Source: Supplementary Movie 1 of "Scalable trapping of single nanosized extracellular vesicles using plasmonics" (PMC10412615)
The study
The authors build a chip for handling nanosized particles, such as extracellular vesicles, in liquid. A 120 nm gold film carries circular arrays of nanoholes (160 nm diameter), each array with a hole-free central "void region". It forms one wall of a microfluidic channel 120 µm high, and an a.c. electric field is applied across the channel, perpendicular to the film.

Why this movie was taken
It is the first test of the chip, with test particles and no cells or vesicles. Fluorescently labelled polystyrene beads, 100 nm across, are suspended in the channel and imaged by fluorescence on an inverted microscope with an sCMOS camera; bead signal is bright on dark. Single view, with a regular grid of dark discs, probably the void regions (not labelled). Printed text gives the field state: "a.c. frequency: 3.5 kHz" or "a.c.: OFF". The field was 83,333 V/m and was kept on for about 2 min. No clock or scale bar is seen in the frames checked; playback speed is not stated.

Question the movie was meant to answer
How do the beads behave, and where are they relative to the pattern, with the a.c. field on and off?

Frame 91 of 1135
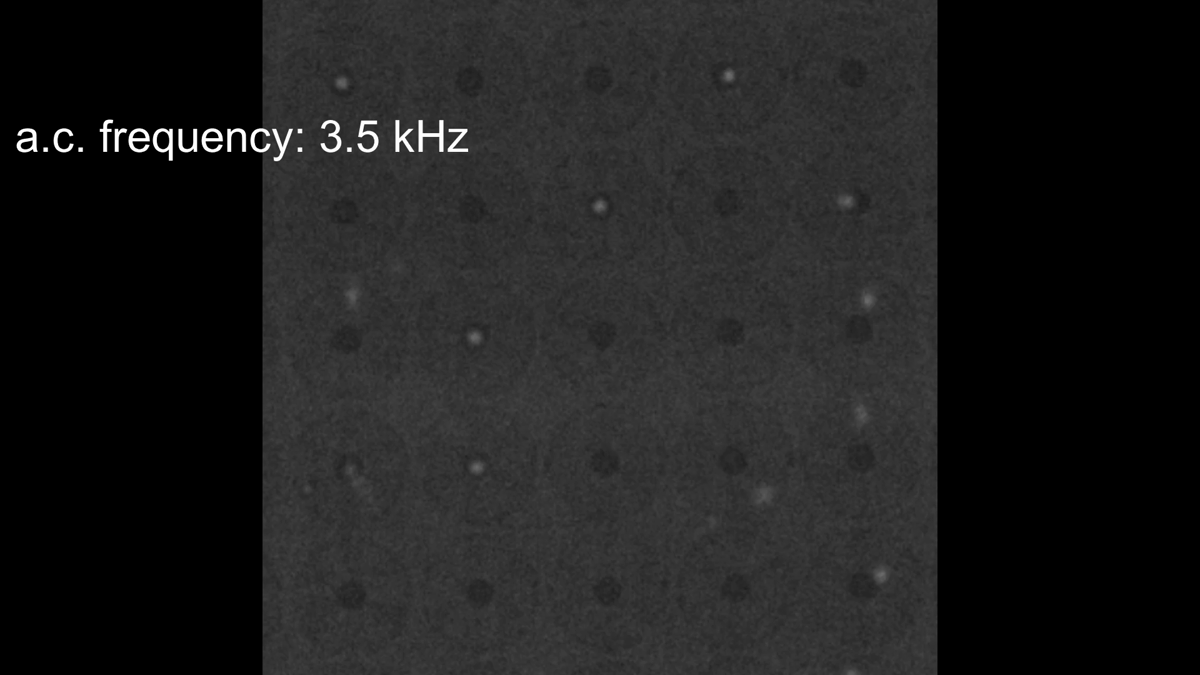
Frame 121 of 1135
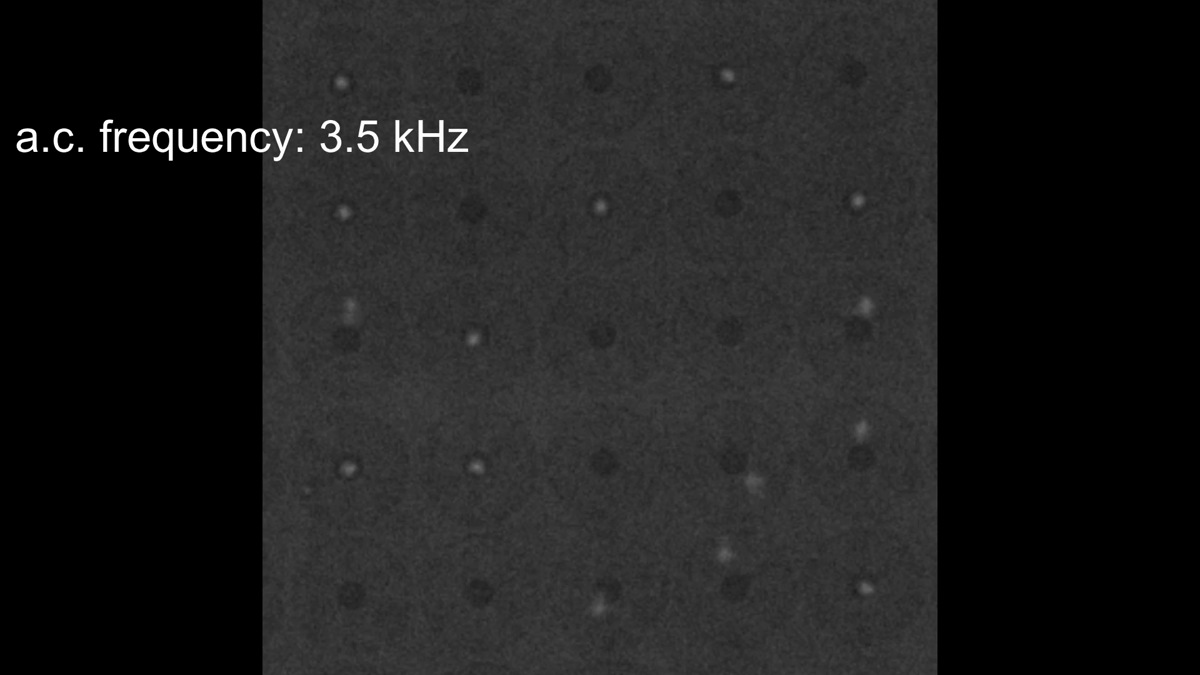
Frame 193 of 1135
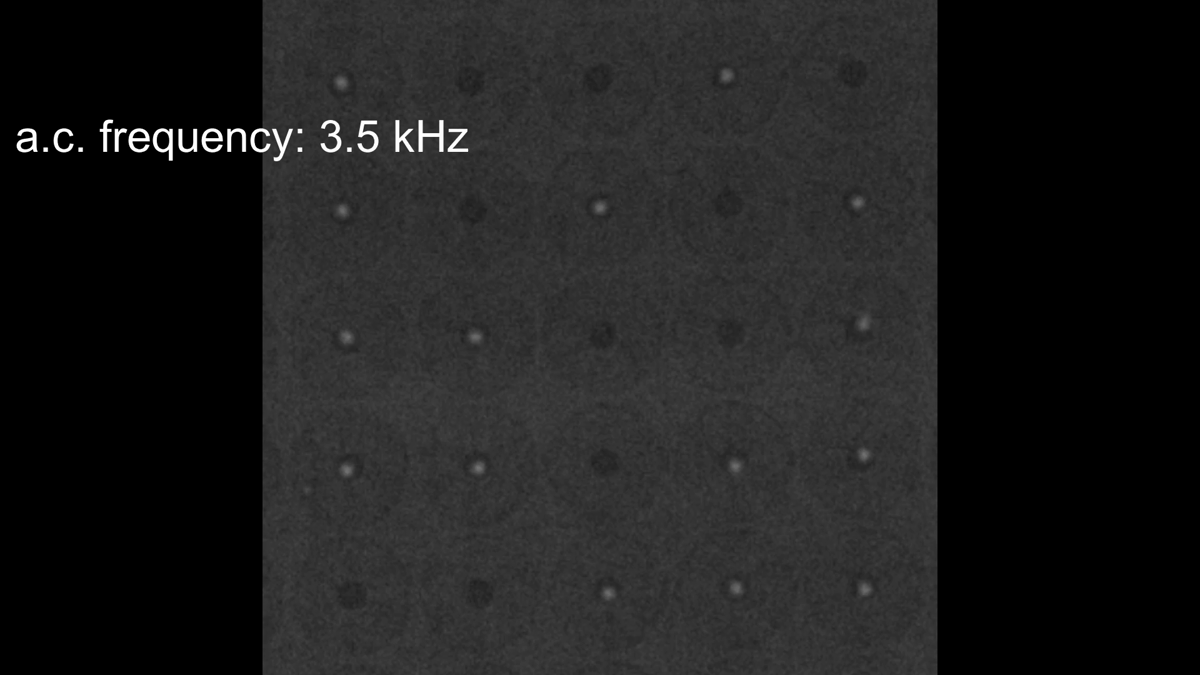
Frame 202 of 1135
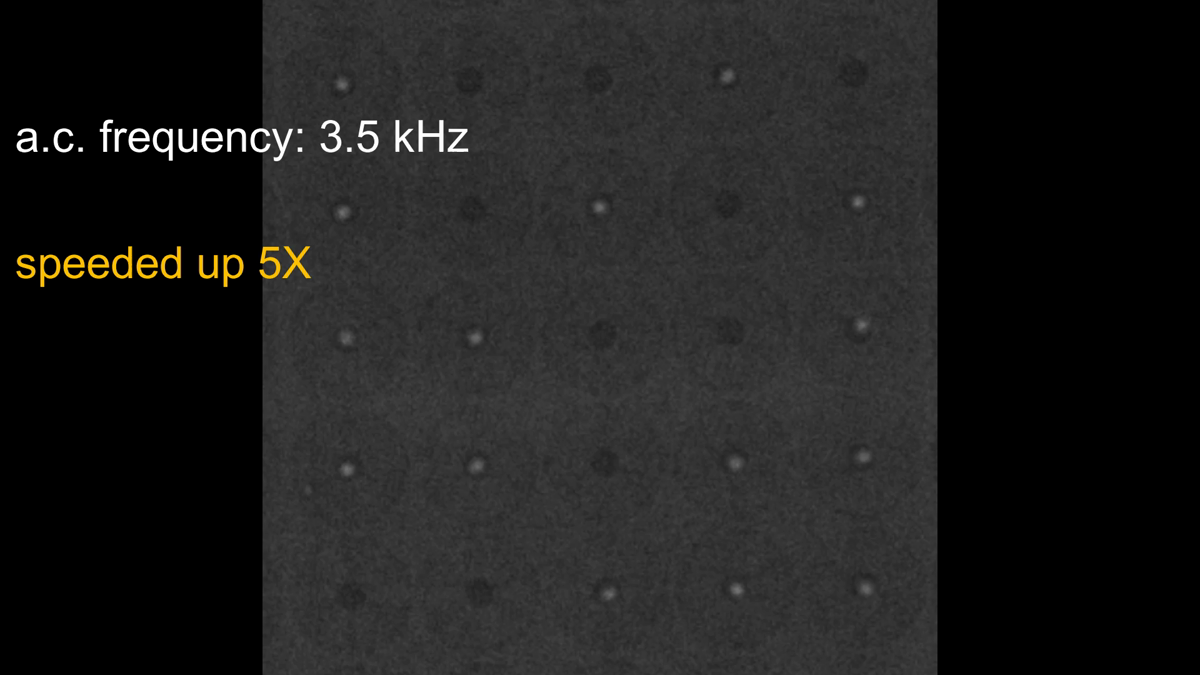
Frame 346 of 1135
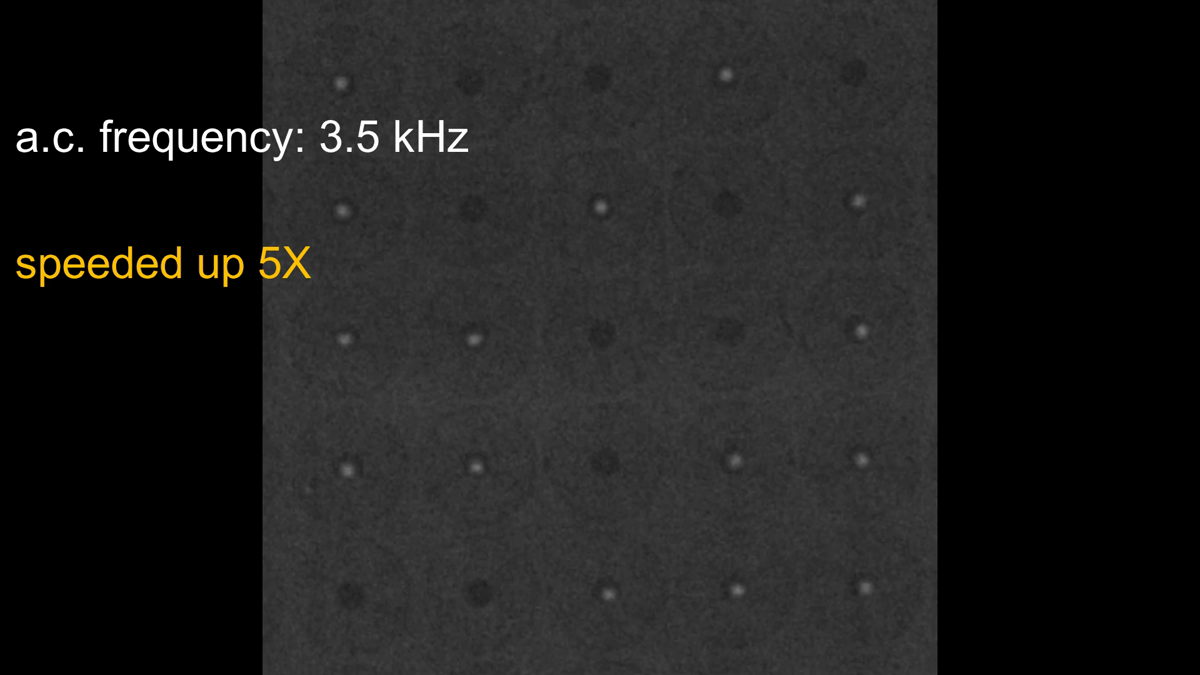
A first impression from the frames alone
Incoming beads wander much less than released beads, suggesting a low-mobility state near the gold before capture. Seen: the bead above the right-hand void of the middle row stays close to a straight line for more than 100 real-time frames (91 to 202), with a sideways excursion well below one void radius, and it remains fairly compact. After the field is off, patches at many voids change sides within one or a few fresh images and smear at once. Established: D of about 4 µm²/s gives about 5 µm sideways spread per axis in about 3 s, and a convergence rate near 0.5 per second suppresses this only modestly. Inference: near the voids and with the field on, beads may already be pressed against or dragged along the film with reduced diffusion, rather than carried as free passive tracers. That would also explain the slow creep and the quiet holding.

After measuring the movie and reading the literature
Beads drift into traps in unusually straight lines
While the electric field is on, most 100 nm beads gliding toward a trap jitter sideways far less than free Brownian motion would give, or than beads do after the field is switched off; why they do so is not known from these movies.

Two tests that would settle the cause, bead height and fast imaging, cannot be done on these files. What can be checked is the motion.

The first reader noticed that beads creeping toward a trap wander less than beads let go when the field is cut. Tracking confirms this. There is one new image per ten file frames in both parts, about 0.33 s if the stated 2 min field time holds. On the inner approach, 11 beads (43 steps) move about 8 px inward but 1.4 px sideways per image (bootstrap 0.9-1.9); position jitter alone predicts 1.1 px. A free 100 nm bead, with each bead's own convergence and exposure blur included, should step 10-11 px; the data allow at most about 0.1 µm²/s. In 5 of 5 tracks the path is straighter than the D = 1 null allows, one only just (void 3,3), and in 3 of 5 it is quieter than a trapped bead. Flow focusing is not the answer.

There are limits. Farther out, at 50-80 px, sideways steps rise to 3.3 px. After switch-off the ensemble spreads at an apparent 1-2 µm²/s while empty voids stay dark, but integrated light doubles, release is staggered and patches are blurred, so that figure is soft.

The contrast repeats in 2 of 2 movies tracked: Movie 7 and Movie 8 (two 200 nm beads; about 5 px against 27 px).

The meaning is less certain. In Movie 1 integrated intensity is constant from about 80 px out, as if beads were already at the film. But lubrication only slows sideways diffusion two- to five-fold, so being near the film is not enough, and in Movie 8 incoming beads brighten strongly, so contact is not shown there. Field-induced pinning over the nanohole pattern, or narrow channels that recentre a bead faster than the camera sees, both fit the flat mean square displacement.

The source invokes image-charge attraction for beads in the trap and computes dielectrophoresis; in the text and Figs 1-2 examined it does not analyse motion before capture. Figs 3-5 and supplementary figure pages were not opened as images. The nearest paper opened measures diffusion after release, not during approach. What is left as new is the measurement, not its mechanism.

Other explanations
1. Fast sideways confinement with normal local mobility, about 35%. Beads ride radial or lattice channels and re-centre faster than one image. The flat MSD fits this at least as well. Against: 12 approach angles do not cluster cleanly on lattice axes. Not separable here.

2. Timing, blending or playback artefact, about 10%. ON and OFF parts share the same refresh, but real time is inferred. First-appearance spots of about 1/6 intensity suggest blending of neighbouring raw frames; that would smear steps, not cut them tenfold.

3. Near-wall lubrication alone, about 5%. Too weak by about tenfold.

4. Flow convergence alone, under 5%. Excluded by both nulls, which assume the inferred time scale.

5. Released-side bias. Defocus, doubled light and a limited window make the Movie 1 ratio uncertain; 'patches change sides' is partly blur. The incoming result does not depend on it.

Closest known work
PMC13002945 (IET; opened at matching passages) is the nearest paper opened. Same: field-on trapping by ACEO plus image-charge attraction, and beads that diffuse freely when the field is turned off (D = 5.4, 7.91, 16.9 µm²/s for about 300, 200, 100 nm beads). Differs: no mobility during approach in the passages read. What is left as new is only the measurement of very low sideways wander before capture, not its cause.
PMC10412615 (source; opened): same movie, no such measurement found.
PMC3433388 (near-wall nPIV; abstract only) and PMC12138874 (AC trapping near constrictions; abstract only): different systems.

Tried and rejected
Stage drift (at most 0.25 px). Convergent flow as sole cause (nulls). Empty voids as control for release halos (near zero until about f1085). Single released patches as a D estimate: rejected because blurred and windowed. Lattice-axis clustering of approach directions: not convincing. Literature searches for near-wall diffusion in AC nanohole traps: no match.

